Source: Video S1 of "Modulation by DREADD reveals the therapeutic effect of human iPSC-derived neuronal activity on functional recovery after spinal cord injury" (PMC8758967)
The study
The authors make neural stem/progenitor cells from human induced pluripotent stem cells, transplant them into mice with spinal cord injury, and use a designer receptor (DREADD), hM4Di, to ask what the activity of graft-derived neurons does for locomotion. The receptor's ligand is clozapine N-oxide (CNO).

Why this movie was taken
It is part of the in vitro test of the receptor before transplantation. Progenitors carrying hM4Di fused to mCherry under the human Synapsin promoter were differentiated into neurons and matured for 30 days in culture. They also express the calcium indicator jGCaMP7f under the same promoter (green, brighter when calcium rises). Single field of view, green channel only. CNO (10 µM) was administered at 60 s. A clock is printed at lower right in the first frame, starting at 00:00, but is absent from the last frame. Frame interval and scale are not stated.

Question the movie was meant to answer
What calcium activity do these neurons show before and after CNO is added, and does it differ between the two periods?

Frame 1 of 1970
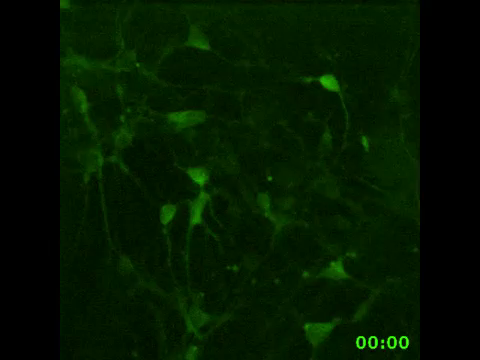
These are human neurons, grown from iPSC-derived progenitors and matured for 30 days, that carry both a calcium reporter and a chemically operated brake. When a neuron fires, depolarisation opens voltage-gated calcium channels, and calcium entering the soma binds jGCaMP7f and brightens it; synaptic input and release from internal stores can add to this. hM4Di is a Gi/o-coupled receptor. In other neurons, its activation by CNO opens GIRK potassium channels, lowers cAMP and reduces transmitter release, so firing falls. The experiment asks whether these young human neurons have enough of that machinery for calcium activity to change once CNO arrives at 60 s.

At 00:00, before CNO, the culture already holds polarised neurons: rounded, bipolar and triangular somata send out thin neurites, some running long distances and crossing near other cells, where synapses are possible but not resolved. Most somata are dim to moderate, with a few brighter, including a compact bipolar cell that also fills its processes. One frame cannot say whether that cell is mid-transient or simply expresses more indicator or lies better in focus. Each neuron must therefore serve as its own baseline. hM4Di-mCherry is not shown, so receptor levels in individual cells are unknown.

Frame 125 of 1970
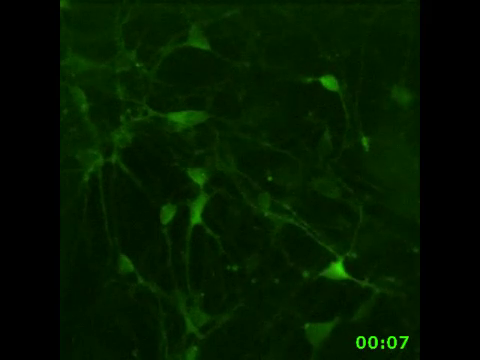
The neurons are spontaneously active before CNO, and they fire in small sets that are mostly out of step with one another. The spindle-shaped neuron brightens with its neurites by 00:01 to 00:02, fades by 00:06 and rises again at 00:07. The upper triangular neuron peaks around 00:02 to 00:04, while an oval soma right of centre appears at 00:02 and fades over several seconds. The bipolar cell and the lower cell of the central pair rise together around 00:06, so the bipolar cell's initial brightness was partly calcium. The multipolar neuron at lower right stays dim until 00:07, then within about half a second lights up in its soma and long processes.

Those processes were already there; calcium has made them visible. A rise this fast throughout the cell suits action potentials, probably a short burst, spreading into the neurites and opening voltage-gated calcium channels. The fades take several seconds, whereas jGCaMP7f lost half its signal within about 0.1 s of brief firing in cerebellar granule-cell boutons [PMC12045362], so they probably reflect continued firing and slow calcium extrusion more than the indicator. Staggered timing argues against a culture-wide synchronous burst here, but does not rule out synaptic drive.

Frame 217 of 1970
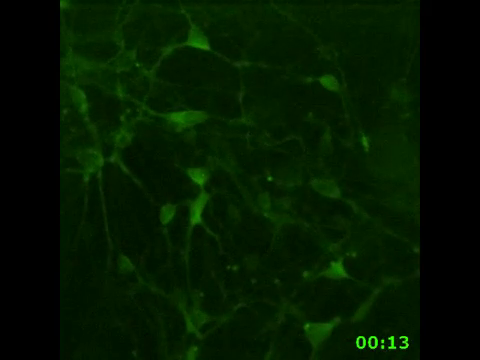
The network passes through a lull, broken only by a small event in the spindle-shaped neuron at 00:10, then several neurons become active close together, still before CNO. The multipolar neuron's calcium falls from 00:08. Its long processes fade almost to background by 00:10 to 00:11, while its soma is still dimming at 00:13. This fits thin neurites, with more membrane per unit volume, clearing calcium faster than the soma. The smooth decline suggests that the burst ended without strong renewed firing. The bipolar cell also fades.

At 00:12 the spindle-shaped neuron and its neurites brighten sharply, and the oval neuron lights up with a long process. By 00:13 the upper triangular neuron has filled its branches with calcium, as the lower-right triangular cell and its elongated neighbour brighten too.

This clustering tempers the earlier emphasis on staggered firing: a subset may share synaptic input, although chance overlap is possible and the multipolar and bipolar cells do not join. The upper cell of the central pair rises with the cluster while the lower one, just as bright, only dims, so brightness alone does not indicate firing.

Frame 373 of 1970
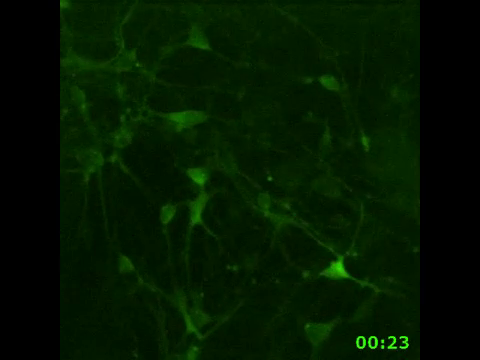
A second wave of firing follows the last cluster, still without CNO. The bipolar cell fires first, at 00:14, then the multipolar neuron about half a second later, together with the branched neuron near the bottom and its long neurite; by 00:16 the left elongated neuron fills its descending process. The multipolar neuron's calcium then falls until about 00:22 and jumps by 00:23, lighting the soma and many of the same long processes. Counting its event at 00:07, its bursts are 7 to 8.5 s apart, which could come from an intrinsic burst-and-recovery cycle or recurring synaptic drive; three events cannot separate these. The bipolar cell also rose just before it at 00:06, but shows no rise by 00:23, so any coupling is loose.

Around 00:17 to 00:18 the upper cell of the central pair fires strongly, and the spindle-shaped, upper triangular and right-of-centre oval neurons rise again only about 5 s after their 00:12 event. Their calcium then drains: the upper triangular neuron's branches fade and the oval soma nears background by 00:23, although the spindle-shaped cell fires alone at 00:22. Quiet gaps of several seconds are normal for single cells here, and suppression after CNO would have to outlast them.

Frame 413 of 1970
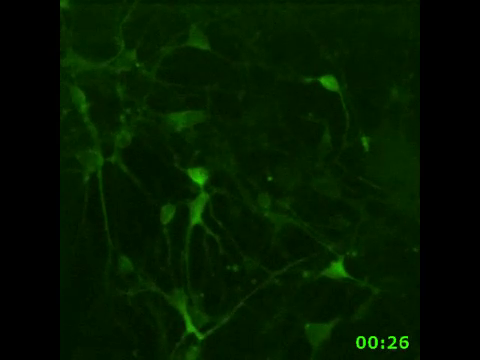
A second cluster of firing builds before CNO, with neurons joining over about two seconds instead of all at once. As the multipolar neuron's burst ends, its neurites fading ahead of its soma, the elongated neuron on the left fills its long descending process at 00:24, and the bipolar cell brightens along its trailing neurite. By 00:25 the central pair brightens and its branches become visible, while a faint neurite appears nearby. At 00:26 the branched neuron near the bottom lights its whole long process in under half a second, too fast for growth and consistent with action potentials invading an existing neurite.

The bipolar cell thus follows the multipolar neuron's third event, about 1.5 s late, after leading the second. Shared or relayed synaptic input could explain this staggering, but a lag of more than a second is too long for a single synaptic delay, so slow build-up to threshold or independent rhythms remain plausible. The spindle-shaped neuron fades meanwhile, so recruitment is partial.

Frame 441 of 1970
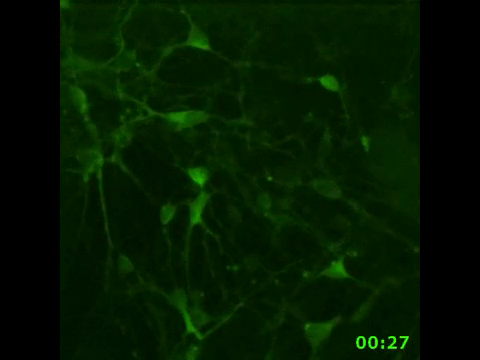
A recognisable subgroup of neurons fires together again, still before CNO. From about 00:26 to 00:27 the spindle-shaped neuron fills the neurites at both ends with calcium in roughly a third of a second. Almost simultaneously the oval neuron right of centre emerges with its long process, the upper triangular neuron's branches reappear, and the lower-right triangular cell and its elongated neighbour brighten.

These same cells clustered at 00:12 to 00:13, and three of them were also active together around 00:02 and 00:17. That repetition makes chance overlap, which I left open earlier, less likely. It favours shared excitatory input or mutual connections, although no synapse is resolved here.

The multipolar and bipolar cells again do not join. Their neurites keep fading, as does the far part of the bottom branched neuron's long process, while the somata hold calcium longer. The culture therefore probably contains at least two loosely coupled groups. This recurring coactivity gives a second baseline measure to compare after CNO.

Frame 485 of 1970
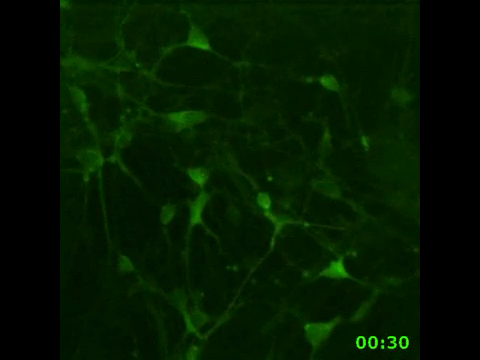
A previously quiet neuron fires while the cluster from 00:27 winds down, still before CNO. Around 00:30 a small oval neuron to the right of the central pair brightens in under half a second, together with a forked process whose long arm descends to the bottom branched neuron. Growth cannot be that fast. Action potentials have probably invaded existing neurites and opened calcium channels there. The branched neuron shows no matching rise, so the crossing suggests at most a possible contact.

Earlier, at about 00:28, the multipolar neuron fires again and a strand running up toward this oval cell becomes visible, then fades by 00:30. Coming about 6 s after its last event, this loosens the 7 to 8.5 s cycle I proposed but keeps it recurrent. It also follows the spindle-shaped group by a second or so, so the two groups may be less separate than I suggested.

The spindle-shaped neuron's neurites clear as that group's activity subsides. A single silent stretch after CNO would therefore not prove inhibition, because some cells are rarely active at baseline.

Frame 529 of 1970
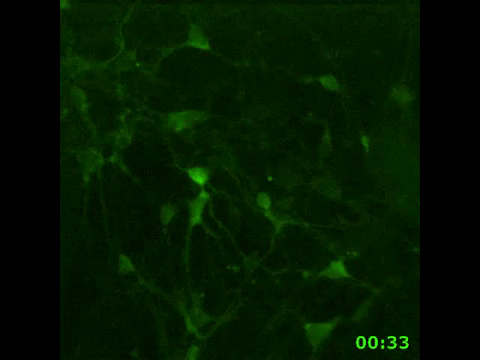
The upper cell of the central pair fires as most of its neighbours quieten, still before CNO. Between 00:32 and 00:33 its soma brightens, and a thin process becomes visible from its base, running past the lower cell and down toward the multipolar neuron. An existing neurite has probably been invaded by action potentials. The lower soma changes little, so the pair contains neurons that can fire separately. The multipolar neuron does not brighten, so this possible contact produced no visible response.

The lower edge of the spindle-shaped soma brightens by itself around 00:31 while that cell's neurites fade, so a second neuron probably overlaps it there. The small oval neuron's long arm clears through 00:32 to 00:33 while its soma dims more slowly. At 00:33 a curved neurite at the upper left lights up from a source I cannot identify. Neurites of the upper triangular and left elongated neurons fade too. Activity therefore keeps shifting between cells at baseline.

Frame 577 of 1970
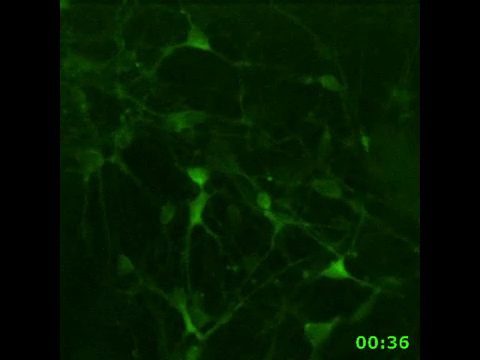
The culture moves from local firing into its broadest recruitment so far, still before CNO. The lower cell of the central pair fires first: by 00:34 calcium fills its side branch and long descending neurite, about a second after its upper partner's event, whose thin process is now fading. The pair can therefore fire in sequence, though one example cannot show that one drives the other.

From 00:35 the oval neuron right of centre emerges with its long process, then the upper triangular neuron's branches fill and the lower-right triangular cell brightens: most of the familiar subgroup, about 8 s after its last event. The spindle-shaped soma has not yet joined; only a faint rise shows near its left neurites. By 00:36 the multipolar neuron jumps in soma and processes, the small oval cell fires again, and the bottom branched neuron's long neurite lights up within half a second.

This overlap weakens my earlier idea of two separate groups. Recurrent excitation or shared input probably links them loosely, with each cell joining when it reaches threshold.

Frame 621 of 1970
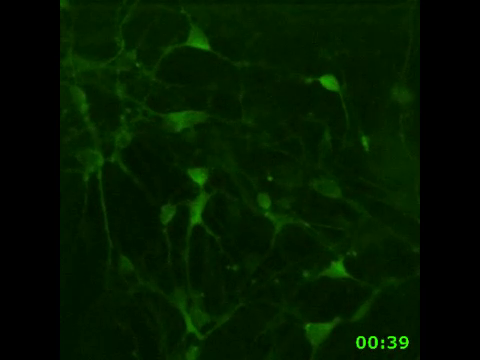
The broad recruitment rolls on to its last members while the first ones shut down, still before CNO. The bipolar cell brightens with its trailing neurite by 00:37, within about a second of the multipolar neuron's jump. The spindle-shaped neuron then fires at 00:37 to 00:38, its soma and left neurites brightening sharply in about half a second, some two seconds behind the rest of its subgroup. By 00:38 the left elongated neuron fills its long descending process in under half a second. The bipolar and left elongated cells also followed the multipolar neuron around 00:24, so a repeated sequence now looks more likely, perhaps through shared or relayed excitation, although the left cell's timing differs.

A dim oval cell left of the central pair, not previously noted, brightens between 00:38 and 00:39 and reveals its own descending process.

Meanwhile the bottom branched neuron loses calcium from the far end of its neurite, and the multipolar neuron's processes fade ahead of its soma. By 00:39 the bipolar neurite is fading too while its soma stays bright, again consistent with faster clearance in thin processes.

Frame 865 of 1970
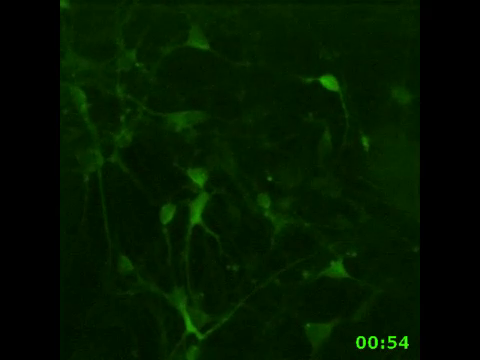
The network keeps circulating activity through different cells as CNO approaches. By 00:41 the small oval neuron fires again, calcium revealing its forked process and long arm. At 00:42 the multipolar neuron bursts, and a blurred soma above the small oval cell, faint until now, lights up strongly. The upper triangular and right-of-centre oval neurons follow at 00:42 to 00:43 without the spindle-shaped neuron, which fires alone at 00:47, so membership of that subgroup varies.

A second set then fires in sequence: the branched and bipolar neurons at 00:43 to 00:44 and the left elongated neuron at 00:44 to 00:45. The upper central neuron fires at 00:45 to 00:46 and the multipolar neuron at 00:49. Around 00:52 the second set returns: the bipolar, left elongated, branched and lower central neurons rise within about a second. They were also active in succession around 00:24 to 00:26 and partly at 00:36 to 00:38, so shared or relayed input probably links them. The multipolar bursts remain 6 to 8 s apart; the branched cell's are 5 to 10 s apart.

By 00:54 the spindle-shaped subgroup is dim while this second set is still clearing calcium. CNO will therefore meet a network whose groups rarely rest for more than about 10 s.

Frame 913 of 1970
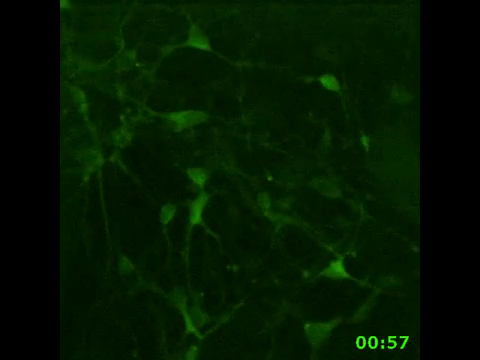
The network ends its lull with a broad burst about 3 s before CNO, so its excitability is intact just ahead of the drug. Up to 00:56 activity mostly drains away: the bottom branched neuron loses calcium from the far end of its long neurite, and the bipolar cell's trailing neurite fades while its soma stays brighter.

By 00:57 the spindle-shaped neuron brightens and the oval neuron right of centre emerges. Within the next half second the upper triangular neuron's branches fill with calcium, the lower-right triangular cell and its elongated neighbour brighten, and the multipolar neuron jumps, along with a strand leading up toward the small oval cell.

The spindle-shaped neuron also led the multipolar one by about a second around 00:22 and 00:27, but it lagged at 00:37, so this order is a tendency that suits shared or relayed excitation and does not prove a connection. The bipolar and branched neurons, which fired about 5 s earlier, do not join. Because such events normally fade over several seconds, this one's decay will overlap CNO addition; a failure to recur would be better evidence of inhibition.

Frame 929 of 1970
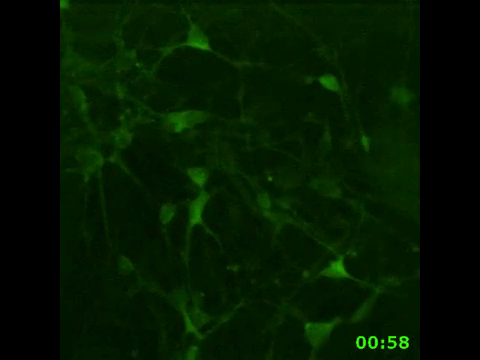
The burst is still spreading through some members while others begin to clear calcium, about 1 to 2 s before CNO. The upper triangular neuron's branches, already filling, become clearer on both sides of its soma, and a strand descending from its right-hand branch stands out, consistent with continued firing. The elongated neighbour of the lower-right triangular cell also brightens, and the multipolar soma stays bright.

Late in the interval, the lower edge of the spindle-shaped soma brightens strongly while the rest of that soma does not change. The same spot brightened alone around 00:31, so a second neuron overlapping the spindle-shaped cell is the likeliest source.

A blurred soma to the right of the bipolar cell brightens over about a second, and a long neurite passing near the bipolar cell becomes visible within about half a second, from an unidentified source. Meanwhile the right-of-centre oval neuron's long process fades, although its soma holds its calcium. Because recruitment and decay already overlap without drug, neither alone will mark CNO's onset.

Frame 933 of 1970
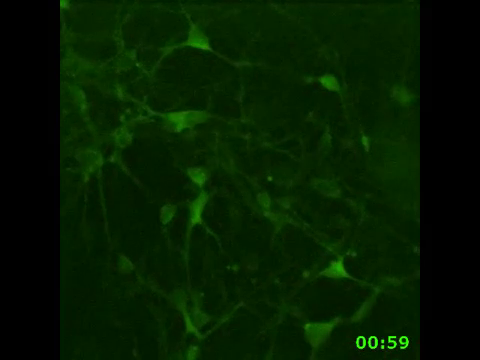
The spindle-shaped neuron starts a second event within the burst, about a second before the CNO label. In roughly a quarter of a second its soma brightens by about a fifth and the neurites at its left end nearly double in signal, so calcium is entering soma and processes together, as renewed action potentials would produce some two seconds after the first event. The lower edge of that soma stays bright, so that signal was not a flicker. The multipolar, upper triangular and bipolar somata and the central pair keep nearly the same jGCaMP7f signal.

At the same moment a diffuse glow rises across the whole field, including the spaces between cells, by about a sixth. Neuronal calcium cannot explain a rise everywhere at once; solution or stray light reaching the dish as the drug was being added is a likelier source, which would place the disturbance slightly ahead of the printed label. Faint strands lose contrast against this glow, so the sudden disappearance of the neurite near the bipolar cell and of the strand below the upper triangular neuron's branch need not mean that they stopped firing. Somata measured against their surroundings remain the safer baseline.

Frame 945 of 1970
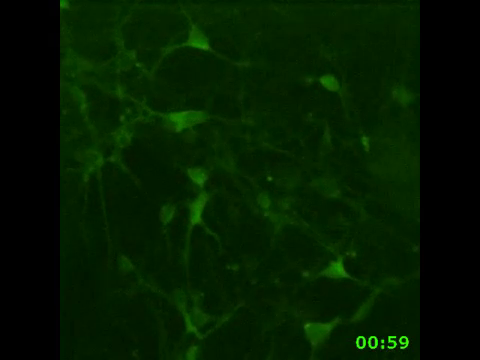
The burst begins to decay in the last second before the CNO label. Over roughly three-quarters of a second, the multipolar neuron's lower-left process sinks almost to background and the strand running up toward the small oval cell thins, while its soma dims only slowly. The upper triangular neuron dims modestly, and the far end of its right-hand branch becomes harder to follow. The spindle-shaped neuron's second event peaks and its left neurites start to clear. This matches the sequence in earlier drug-free events: firing probably slows, and thin neurites clear calcium before the soma does.

The diffuse glow persists over the whole field, so solution may already be entering the dish, and the label cannot be taken as the exact moment of contact. The central pair changes little, and no further neuron clearly starts an event. CNO meets a network already descending from a burst. Continued dimming just after 60 s would be expected anyway; the informative test is whether these neurons fire again on their usual schedule of about 5 to 14 s.

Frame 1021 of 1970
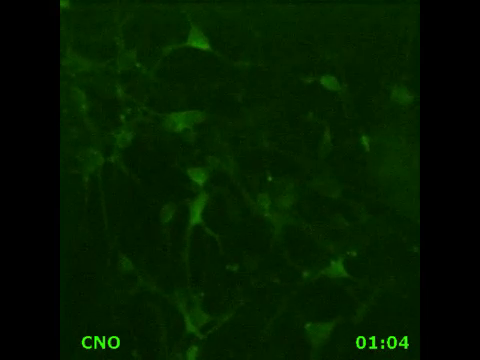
The network meets CNO while still winding down, and the drug's own effect cannot yet be separated from that decay. One neuron fires first: at 01:00 to 01:01 the upper triangular soma brightens to its highest level so far, its right-hand branch and the strand below it fill with calcium, and all fade from 01:02. Nearly everything else loses calcium gradually: the spindle-shaped neuron, the lower-right triangular cell and its elongated neighbour, the multipolar soma behind its already cleared strand. At 01:04 the blurred soma to the right of the bipolar cell begins a new event, so firing has not stopped everywhere.

The diffuse glow that began at 00:59 is slowly clearing, and an out-of-focus body drifts past and settles beside the small oval cell at 01:00 to 01:01. Fluid is probably moving across the culture, so mechanical or chemical disturbance from the addition is a rival explanation for any early change.

In other neurons GIRK current develops with a time constant of 0.2 to 0.7 s once agonist arrives [PMC7435011], but CNO must first mix and reach these cells. Only about 7 s have passed since the 00:57 burst, so this quiet is still within baseline.

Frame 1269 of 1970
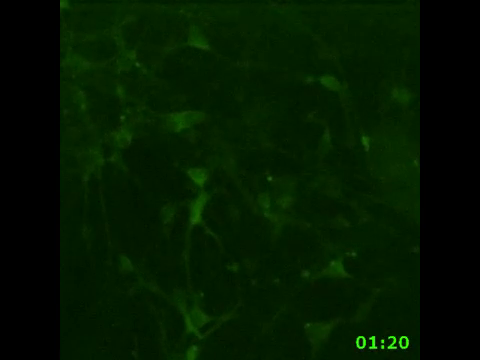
The network has stopped its recurrent bursting, and for most cells the silence now outlasts their baseline pauses. The subgroup containing the spindle-shaped, upper triangular and right-of-centre oval neurons fired every 5 to 14 s before, yet by 01:20 no joint burst has come since 00:57. The multipolar neuron, which burst every 6 to 8.5 s, also stays dark for some 22 s. The bipolar, left elongated, left oval and lower central somata sink below their lowest pre-drug levels and go flat, suggesting that regular firing had been holding their calcium up.

Two cells are exceptions. The bottom branched neuron fires at 01:07 to 01:08, soma and long process together, about 15 s after its 00:52 event. The blurred soma near the bipolar cell fires again around 01:16, as strongly as before CNO.

The pattern suits hM4Di lowering excitability through GIRK channels and weakening transmitter release. In neonatal mouse hippocampal neurons, however, hM4Di stopped synchronous activity without hyperpolarising the soma, by cutting glutamate release [PMC11489827], so young human neurons may be silenced mainly at their synapses. Neither step is measured here. In the companion mCherry-only culture most neurons also pause for roughly 15 to 30 s after addition, so this early silence cannot be credited to the receptor alone.

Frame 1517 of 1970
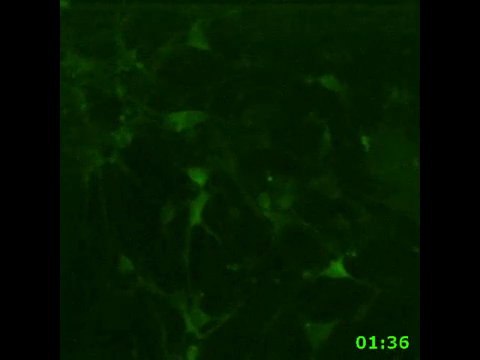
Some neurons now escape the silence, first alone and then together. At 01:21 the multipolar neuron bursts by itself: its soma, right-hand process and the strand toward the small oval cell fill with calcium, about 23 s after its last event. The strand nearly clears by 01:25 and the soma is dim by 01:30. The oval neuron right of centre rises modestly at 01:26, and at 01:29 a small triangular neuron near the lower left fires with a process running down from it.

At 01:30 to 01:31 several cells fire within about a second: the small oval and multipolar neurons, then the spindle-shaped neuron with its left neurites, then the upper central cell. The spindle-shaped event is as large as those before CNO, and the upper central one reaches roughly half to two-thirds of its earlier size, so recruitment between cells still works.

The upper triangular, bottom branched, bipolar, left elongated and lower central neurons show no clear transient. Suppression is therefore uneven. The multipolar cell may carry little hM4Di or couple it weakly, and its solitary burst suits an intrinsic rhythm, while its partners may need synaptic drive that reduced release no longer supplies. Receptor level is not shown, so this remains a guess.

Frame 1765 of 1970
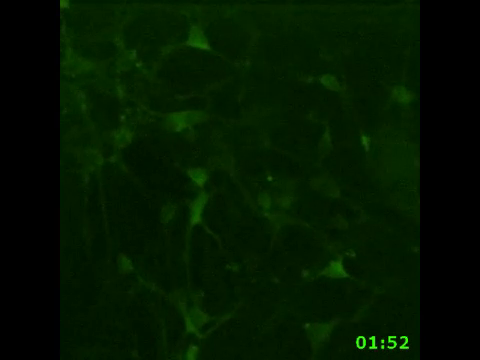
The upper triangular neuron fires again in CNO, so another member of the familiar subgroup has been slowed, not silenced. At 01:43 calcium fills its branches in about half a second as the right-of-centre oval neuron reappears with its long process. For the upper triangular cell this ends a gap of about 43 s, against 5 to 11 s at baseline. The spindle-shaped neuron does not clearly join, though the overlapping cell at its lower edge fired alone at 01:37.

At 01:45 the multipolar neuron and its strand toward the small oval cell light up, about 14 s after its last event and longer than any of its baseline gaps. By 01:46 the small triangular neuron near the lower left fires with its descending process, the upper triangular cell rises again at 01:48, and the blurred soma near the bipolar cell fires at 01:50. The subgroup again leads the multipolar cell by a second or two, so whatever links them may still work, although the two cells that lead are only part of it.

Partial hM4Di coupling, excitation occasionally overcoming inhibition, desensitisation or recovery from the addition itself could explain the return. The bipolar, bottom branched, left elongated and lower central neurons show no clear transient, so recovery is partial.

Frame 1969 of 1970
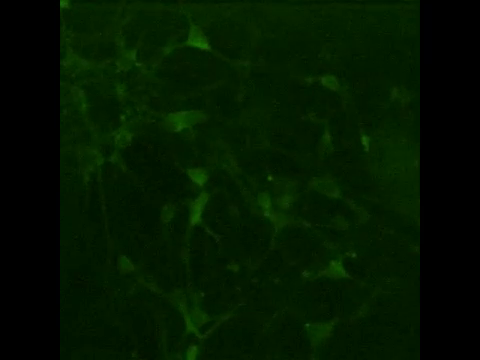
The network ends in partial suppression: some neurons keep bursting in CNO, but recruitment stays narrow. Around 01:52 the spindle-shaped neuron fires, filling its left neurites, and about half a second later the multipolar neuron brightens with its right-hand process and its strand toward the small oval cell. That is about 8 s after its last event, within its baseline spacing. The small triangular neuron near the lower left fires twice, at 01:54 and 01:55, lighting its long descending process, and the overlapping cell at the spindle's lower edge follows at 01:57. These signals largely clear by about 02:00. Around 02:02 the upper triangular and right-of-centre oval neurons fire together, about 19 s after their last joint event.

The bipolar, lower central, left elongated, left oval and bottom branched neurons show no clear event. hM4Di probably weakens transmission, and perhaps raises firing threshold, unevenly between cells. Calcium events are sparser than before CNO and come from fewer cells, with some late recovery; because a culture can also be disturbed by the addition itself, the persistent silence of particular neurons is stronger evidence than the early pause, and it still needs the mCherry-only control.

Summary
These human neurons form a loosely coupled, spontaneously bursting network. Firing opens voltage-gated calcium channels, and jGCaMP7f brightens in somata and existing neurites; thin neurites lose half their signal in about 2 to 3.5 s, the multipolar and bipolar somata in about 4 to 5 s. Before CNO, activity circulated among cells. A subgroup (spindle-shaped, upper triangular and right-of-centre oval neurons) fired together around 00:01 to 00:02, 00:12, 00:17, 00:27, 00:35 to 00:37 and 00:57, and without the spindle at 00:43. A second set (bipolar, left elongated, branched and lower central neurons) fired in loose succession, most tightly at 00:52. The multipolar neuron burst every 6 to 8.5 s.

The CNO label appeared at 01:00, as the 00:57 burst was decaying; a field-wide glow from 00:59 suggests that addition began slightly earlier. The network then stayed mostly quiet until 01:20, apart from the upper triangular, branched and one blurred neuron. The multipolar neuron resumed at 01:21, a small group fired at 01:31, and the upper triangular and oval cells returned at 01:43. Narrower bursts continued to 02:02. hM4Di can open GIRK channels and reduce transmitter release, but in neonatal mouse neurons only the second was detected [PMC11489827]; neither was measured here.

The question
Before CNO, the neurons show frequent, staggered transients with recurring group events (for example frames 441, 833 and 913). Afterwards, events are rarer and recruit fewer cells: in 16 followed neurons, about 100 transients in the minute before against about 23 in the 64 s after. Only about 4 came in the first 20 s, with more later. Seven of the 16, including the bipolar, left elongated and lower central cells, had no clear event after 01:00. Activity therefore differs between the periods, as reduction without silence.

The companion mCherry-only culture qualifies this. Its neurons also mostly paused for about 15 to 30 s after CNO, but the clearly bursting ones then all resumed, although two still fired less often than before. The early silence is thus not specific to the receptor; the later, lasting silence of many hM4Di-culture neurons fits it better. Each condition is one field with few cells, and the assignment of the two files rests on their order. Bleaching explains little: cells that were quiet from the start, such as the branched neuron, ended only about 10% dimmer, the field did not shift sideways, and the multipolar neuron's events stayed full-sized.

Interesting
1. The multipolar neuron escapes early, at 01:21, 01:31, 01:45 and 01:52, at intervals of about 8 to 14 s, so it is slowed at first and near baseline by the end. It may have little hM4Di or an intrinsic rhythm. The escape is fairly certain, its cause is not. Test: compare mCherry level with suppression in each cell, patch-clamp it, and block synaptic transmission.

2. Suppression is selective. The second set nearly disappears, with one branched-neuron event at 01:07, whereas the multipolar, spindle-shaped, upper triangular and a small lower-left neuron keep firing. Cells that depend on synaptic drive may fall silent while intrinsically active ones persist. Moderate confidence in the pattern, low in the cause. Test: block glutamate receptors before CNO and see whether the same cells fall silent.

3. Both cultures pause just after addition, and a body beside the small oval cell drifts as the glow rises. Flow, temperature, vehicle or CNO itself could quieten neurons briefly. Moderate confidence that addition contributes, from one field per condition. Test: add vehicle alone, then use continuous perfusion, longer recordings and washout in both cultures.

